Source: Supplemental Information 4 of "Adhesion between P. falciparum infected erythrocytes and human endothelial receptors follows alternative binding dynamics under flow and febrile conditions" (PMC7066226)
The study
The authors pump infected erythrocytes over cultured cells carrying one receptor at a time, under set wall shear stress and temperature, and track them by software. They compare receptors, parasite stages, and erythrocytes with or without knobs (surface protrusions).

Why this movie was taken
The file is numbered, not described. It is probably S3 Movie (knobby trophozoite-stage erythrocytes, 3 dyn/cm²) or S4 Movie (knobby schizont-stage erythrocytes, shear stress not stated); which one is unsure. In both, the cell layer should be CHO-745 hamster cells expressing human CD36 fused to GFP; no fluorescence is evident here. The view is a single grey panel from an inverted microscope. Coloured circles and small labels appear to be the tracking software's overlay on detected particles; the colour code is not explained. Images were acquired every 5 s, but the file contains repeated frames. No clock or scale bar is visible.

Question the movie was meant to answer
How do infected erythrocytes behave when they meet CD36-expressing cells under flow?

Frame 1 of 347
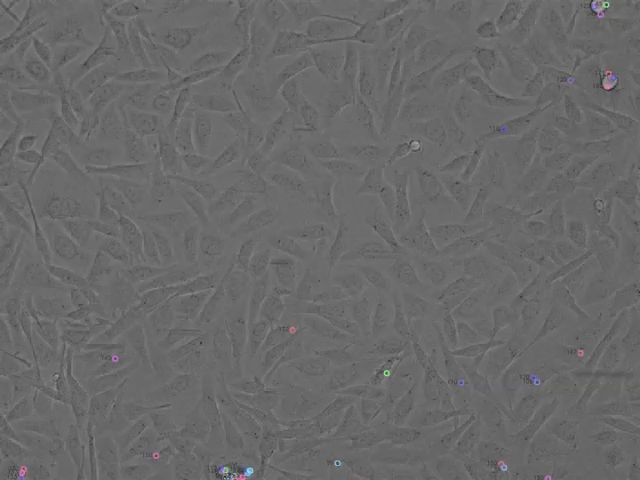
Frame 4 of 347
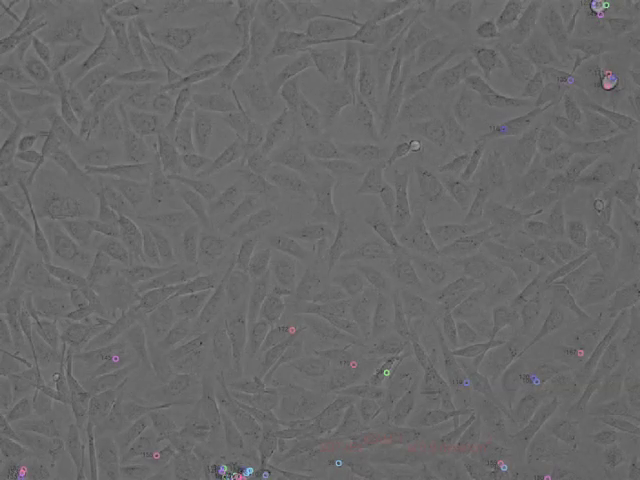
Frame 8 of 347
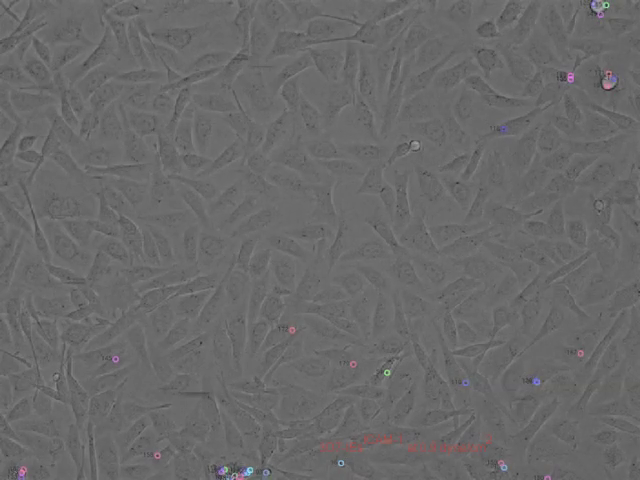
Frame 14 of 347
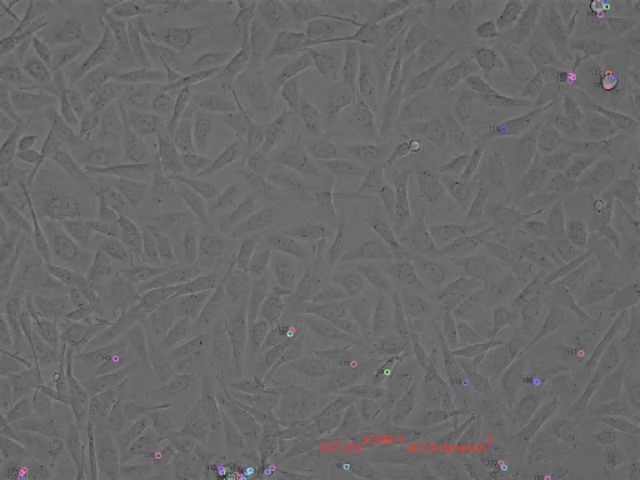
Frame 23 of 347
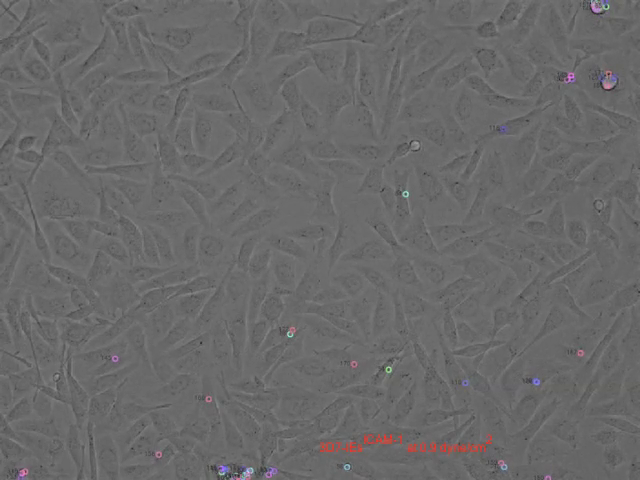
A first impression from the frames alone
One particle creeps along the flow axis in bursts and pauses, then holds. Seen: across the sheets this mark moves only one way, about seven ring widths by frame 233. The larger steps fall near 44-47, 80-89 and 227-233, with long stalls between, and it barely moves afterwards. Passing erythrocytes cross as streaks within one exposure, so this one is braked far below free speed. Known: cells can roll when rear bonds break and front bonds form, and ICAM-1 rolling differs between parasite lines. Inference: a small, fluctuating number of PfEMP1-receptor bonds gives slip and re-arrest, and the last stall may mean more bonds share the load. Several marks crowd the body later and the last burst is partly sideways, so a switch to a neighbouring body is possible.

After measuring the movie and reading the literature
One lone creeping mark among stationary bound cells
In a movie the authors use to show that malaria-infected red cells stay still once stuck to cells carrying ICAM-1, one tracked object creeps roughly 46 micrometres downstream in steps and pauses, but the tracking rings hide whether it is one rolling cell or a small clump being dragged, and nothing shows that ICAM-1 holds it.

What cannot be tested comes first. There is no ICAM-1 block, no receptor-free control movie, no second ICAM-1 field and no view of the body beneath the ring. This is one object in one movie.

The movie is not on CD36: its caption reads 3D7-IEs ICAM-1 at 0.9 dyne/cm2. It is the paper's example of binding the authors call stationary.

One marked object near the lower edge nevertheless moves. A ring template follows it from x=337 to x=387 px with an 11 px sideways shift: about 46 µm in roughly 10 min, assuming twofold downsampling and 5 s images. It creeps 12 px early, pauses, steps 11 px at frames 44-47, advances again at 79-91, holds for over 3 min, steps about 9 px at 227-233 and stays. The first reader was right, except that the early creep is steady and there are 2-3 px backward flickers.

It is not drift (0.05 px). Reversed playback is unlikely: track numbers also fall in CD36 movies where bound cells accumulate, and in a CSA movie 161 tracks go right and 14 left. The obvious rival is a label hopping between fixed bodies. I checked four stopping places before and after the mark's stay; they look like background, though only one positive control was well placed. Early movement keeps one hue and label for 28 px, and the late step carries two rings together. Against this, identity changes around frames 77-95 under compression blur, and in another crowded cluster hand-offs seem to produce a false 12.8 µm upstream run. I put real movement at about 0.8.

The object is an exception: 1 of 61 linked segments travels 20 µm or more, against 28/148, 23/138 and 40/179 on CD36, at higher shear. The authors' general statement holds here, with one outlier they do not mention. Fig 5A has a few ICAM-1 traces tens of µm long, which may be movement or hand-offs.

Cause is untested. Rolling, sliding and dragging look alike under a ring. Two or three rings about 4 µm apart after frame 80 suit one over-segmented cell or a small conglomerate, which the paper says is common. A few cells bind even GFP-only CHO cells, so one object cannot be assigned to ICAM-1. Fluctuating bond number is reasonable; more bonds in the last stall is speculation.

Whether cells roll on ICAM-1 is already disputed in print, as the source paper's introduction says, and a review covers ICAM-1 catch bonds and both static and rolling interactions. What remains new is one slow, unremarked exception.

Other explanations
1. Label hopping between stationary bodies: about 0.08. For: identity changes at about 77-95 and after 233, several rings together, a -12.8 µm false run in another cluster. Against: stops look empty before and after, many small steps under one label, paired shift at 227-233. A faint body could be missed.
2. A small clump or debris dragged, not one rolling cell: about 0.4 of the real-movement share. For: multiple rings; the paper says cells on ICAM-1 form conglomerates. Against: a single ring before frame 77.
3. Two different bodies, one moving until about 77-95 and another later: about 0.08. For: identity change and blur there. Against: the stop at x=376 is empty in frames 52-74 and the object at 363 is gone later, so a second body would have to arrive as the first left.
4. Background-subtraction ghost: about 0.04; explains flicker on static bodies, not a 50 px path.
5. Stage drift: excluded. Reversed playback: unlikely.
6. Non-ICAM-1 holding: not excluded, and independent of 1-5. The paper reports 3-6 bound cells per 0.2 mm2 on GFP-only CHO cells after 30 min at 0.9 dyn/cm2.

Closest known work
PMC7066226 (opened; nearest): same movie, concludes ICAM-1 binding is stationary. Its introduction says others described ICAM-1 adhesion as rolling and others as static; its discussion says Antia et al. saw a few to tens of µm/s in assays on recombinant CD36 and ICAM-1. Same: receptor and the rolling-or-static question. Differs: here about 0.08 µm/s on receptor-expressing cells. What is left as new: one unremarked slow exception in the authors' own example movie.
PMC9192966 (opened; review): ICAM-1 catch bonds and CD36 slip bonds (Lim et al. 2017), slower association to ICAM-1, static and rolling interactions both known; no such creep in the passages read.
PMC1885275 was tried from memory as a possible Antia et al. id; not in the open collection, not read.
PMC6538777 (not opened; opening only): ICAM-1/EPCR binding heterogeneity in 3D brain microvessels.

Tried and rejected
Reversed playback (suggested by falling track numbers): rejected by accumulation and drift direction in other movies. Stage drift: rejected. A saturation-based ring segmentation missed the object in many frames; replaced by a ring template, which also finds the CD36 movement. A possible second mover near (403,190) was rings flickering over a fixed place, with leftward steps. Label hopping was tested at four stops and not supported, though two of three positive controls there were mis-centred and uninformative. Searches for trackdem and Antia et al. did not return them. The body under the ring could not be read.

